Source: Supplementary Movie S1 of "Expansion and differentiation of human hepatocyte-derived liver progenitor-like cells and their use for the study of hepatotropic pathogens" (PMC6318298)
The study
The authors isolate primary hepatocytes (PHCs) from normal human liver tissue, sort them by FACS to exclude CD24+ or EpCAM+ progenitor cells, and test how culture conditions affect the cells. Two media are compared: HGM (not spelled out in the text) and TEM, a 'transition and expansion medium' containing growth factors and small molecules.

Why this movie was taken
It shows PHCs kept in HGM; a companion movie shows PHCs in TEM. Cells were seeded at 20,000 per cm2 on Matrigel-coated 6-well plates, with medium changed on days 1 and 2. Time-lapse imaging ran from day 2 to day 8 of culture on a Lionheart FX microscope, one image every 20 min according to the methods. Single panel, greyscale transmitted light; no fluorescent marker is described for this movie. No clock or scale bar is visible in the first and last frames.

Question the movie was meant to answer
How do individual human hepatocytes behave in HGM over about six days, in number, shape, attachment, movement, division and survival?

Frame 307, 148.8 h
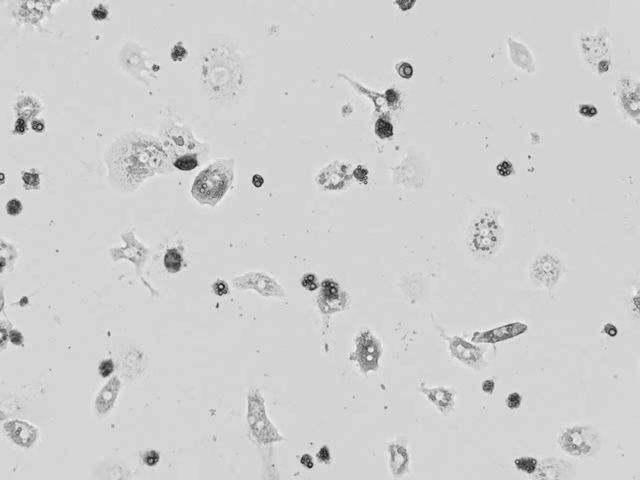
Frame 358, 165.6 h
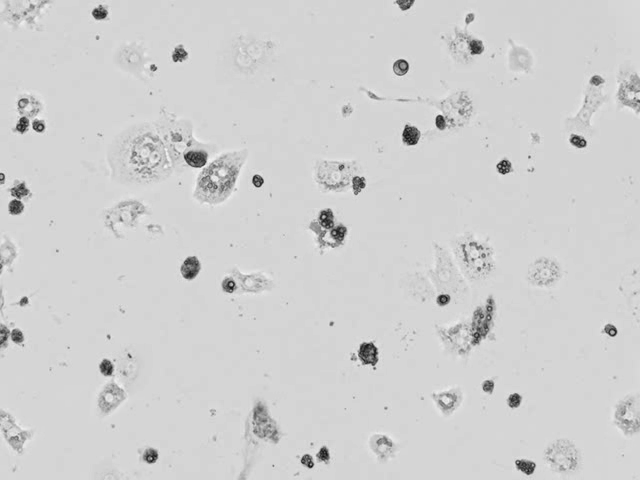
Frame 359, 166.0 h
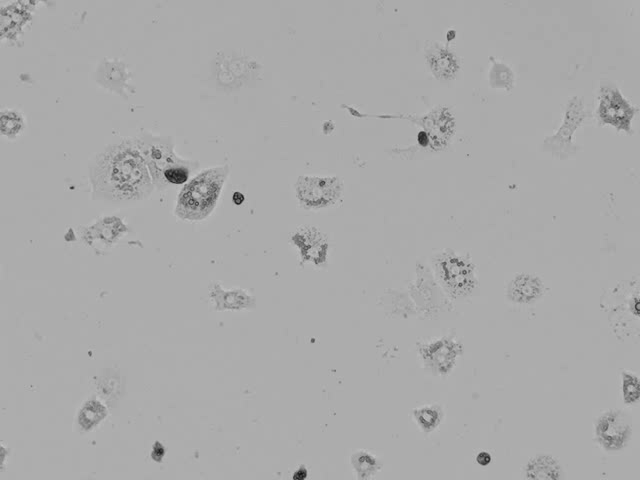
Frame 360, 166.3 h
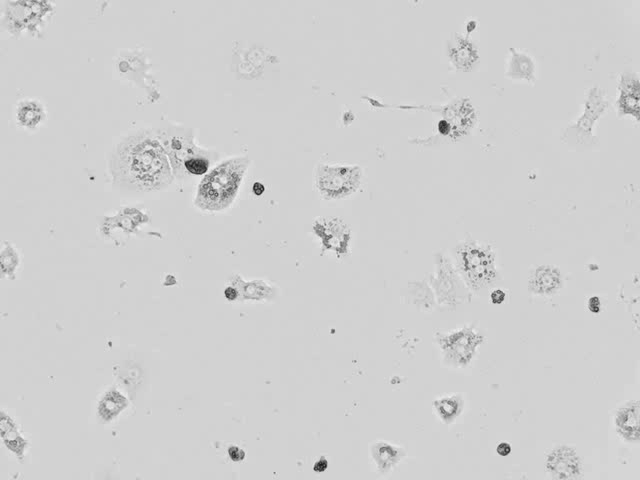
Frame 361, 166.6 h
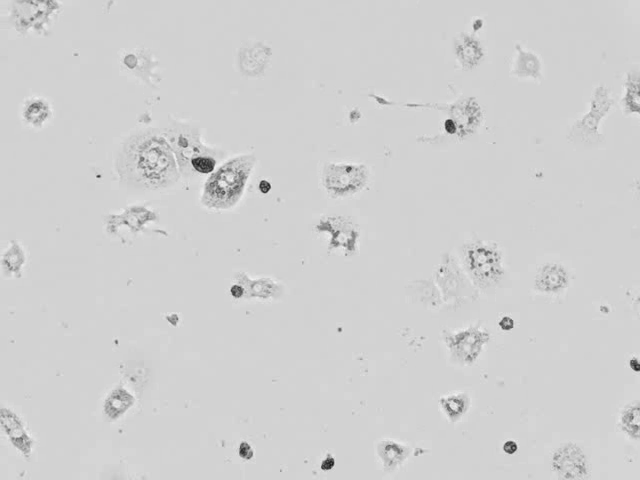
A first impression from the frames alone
A late mitosis in non-expansion medium probably fails cytokinesis and leaves a migratory binucleate hepatocyte. The frames show this cell pulling in its edges from about 151.5 h, becoming a dense round body at 152.1 h and cleaving into two equal halves at 152.5 h. It then flattens into what looks like one thin cell with two pale nuclei, which are still side by side at 163.0 and 184.1 h. Adult hepatocytes are often binucleate or polyploid through incomplete cytokinesis. My notes cite furrow regression in human hepatocyte organoids (PMC11090133). Failed cytokinesis is an inference, because a very thin boundary could be missed. The unusual points are that it happens after more than four days in the comparison medium, in an isolated migratory cell and not in a colony. Even a permissive M phase may therefore not raise cell number.

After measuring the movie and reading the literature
One human liver cell nearly divides, then doesn't
In the medium where human liver cells mostly stay put, one isolated cell rounds up and pinches into two halves, but within about an hour and a half the pinch disappears, and its two nuclei stay side by side for most of the remaining film, probably in one cell.

The event is real, but it is one cell in one movie, and the test that would decide its outcome, a membrane marker, cannot be run on it. The substitute, brightness of the gap between the nuclei, did not separate this cell from dividing controls.

A cell that pulled free of the four-cell island at about 63-65 h is followed by eye, across several field jumps, as a thin single-nucleus cell. At 151.5 h it retracts, at 152.1 h it is a dense body, and at 152.5 h it has two lobes with clefts on both sides. No field jump or duplicated frame falls here. The mother's nuclear ring has a radius of 9-9.5 px, the two later nuclei 7 px each.

The neck stays dark and the clefts are gone by about 153.8 h. The nuclei come back from 28 px apart to 12-16 px and are paired wherever they can be resolved from 156 to 185 h. They share a spread edge, and the whole unit twice contracts into one smooth body without a cleft. This fits furrow regression and a binucleate cell, which I put at about 70%.

Several things count against it. A dark line lies between the nuclei at 154-157 h, the nuclei are unreadable from about 168 to 177 h, and in the last hours they move apart again to 20-23 px with most granules round one of them. The first reader stopped before this. Sisters that stay stuck together are the main rival (about 25%).

In the TEM movie, 5 of 8 mitosis-like events were readable and all 5 gave daughters 33-59 px apart within five frames; one unreadable event might be another regression. In HGM I found 1 furrowed M phase in the candidates viewed. These counts cannot show an effect of the medium, and the idea that M phase in HGM generally fails to raise cell number is not supported. Mechanism is untested.

The paper does not report this. It says most HGM cells look stationary, counts divisions only in TEM, and shows the converse, a two-nucleus cell dividing in two (Fig. S1d). Late furrow regression is already shown with markers in human fetal hepatocyte organoids, 0.5-2.5 h after furrowing (PMC11090133); about 1.3 h here falls in that range. It has also been filmed in TGFbeta-treated hepatocytes in 2D (PMC5125678). What is left as new is a single, unmarked case in an isolated primary human hepatocyte.

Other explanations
1. Completed division with sisters staying stuck, overlapping or joined by a midbody: about 25%. For: full-looking clefts at 318; dark line at 324-332; nuclei 20-23 px apart at the end with an uneven granule share. Against: common lamella, 12-16 px apart from 329 to 418, two smooth joint contractions; TEM sisters move apart.
2. Division completed, then sisters fused: about 3%; not separable from regression here.
3. Contraction of an already binucleate cell, or two cells colliding: about 1%. The mother has one ring for many hours and no second cell arrives.
4. Field jump or focus change: below 1%. Jumps are at 2, 32, 115-117, 195, 252 and 359-362, no duplicated frames; the event is at 315-322 and neighbours do not change.
5. Not a hepatocyte: about 5%, overlapping the above. It came from a granular island cell, and sorted cells were about 99% ASGPR1-positive (Fig. S1c), but this cell has no marker.

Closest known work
Nearest: PMC11090133 (opened): live imaging of fetal-derived human hepatocyte organoids; 5-8% of M phases give a binucleate cell by furrow regression 0.5-2.5 h after ingression. Same: human hepatocyte lineage, furrow then regression, same time scale. Differs: fetal, 3D, expanding, with membrane and tubulin markers. Left as new: one unmarked case in a cell from adult-type liver tissue, isolated in 2D on Matrigel in a medium where most cells do not divide.
PMC5125678 (opened): MMH/E14 hepatocytes in 2D; TGFbeta1 gives furrow regression and one binucleate daughter by video microscopy, seen only in treated cells. Differs: cell line, TGFbeta added. TEM contains A83-01 (Fig. S1f legend), a TGFbeta-receptor inhibitor (established knowledge); one event cannot test that explanation.
PMC3485502 (opened): review; cytokinesis failure makes binucleate hepatocytes, and Akt inhibition in primary culture prevents incomplete cytokinesis.
PMC5293263, PMC5740157, PMC6405944 (search only): mouse hepatocyte binucleation or polyploidization.

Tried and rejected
Transient-darkening detector: ranks the target 43 of 255 in S1 but is swamped by debris and moving cells and skips frames near field jumps; used to pick events to view, not for rates. First automatic nuclear fit merged or jumped nuclei, and some hand marks in a check were off-centre; both were replaced by the refit in a check, which raised the mid-movie distance slightly (12-16 px) and confirmed the late rise. Gap-brightness border test: overlapped between target and controls, dropped as a decider. S2 event at 317 (two lobes, then one round body): possible second regression, but three bodies are present and it is unreadable.

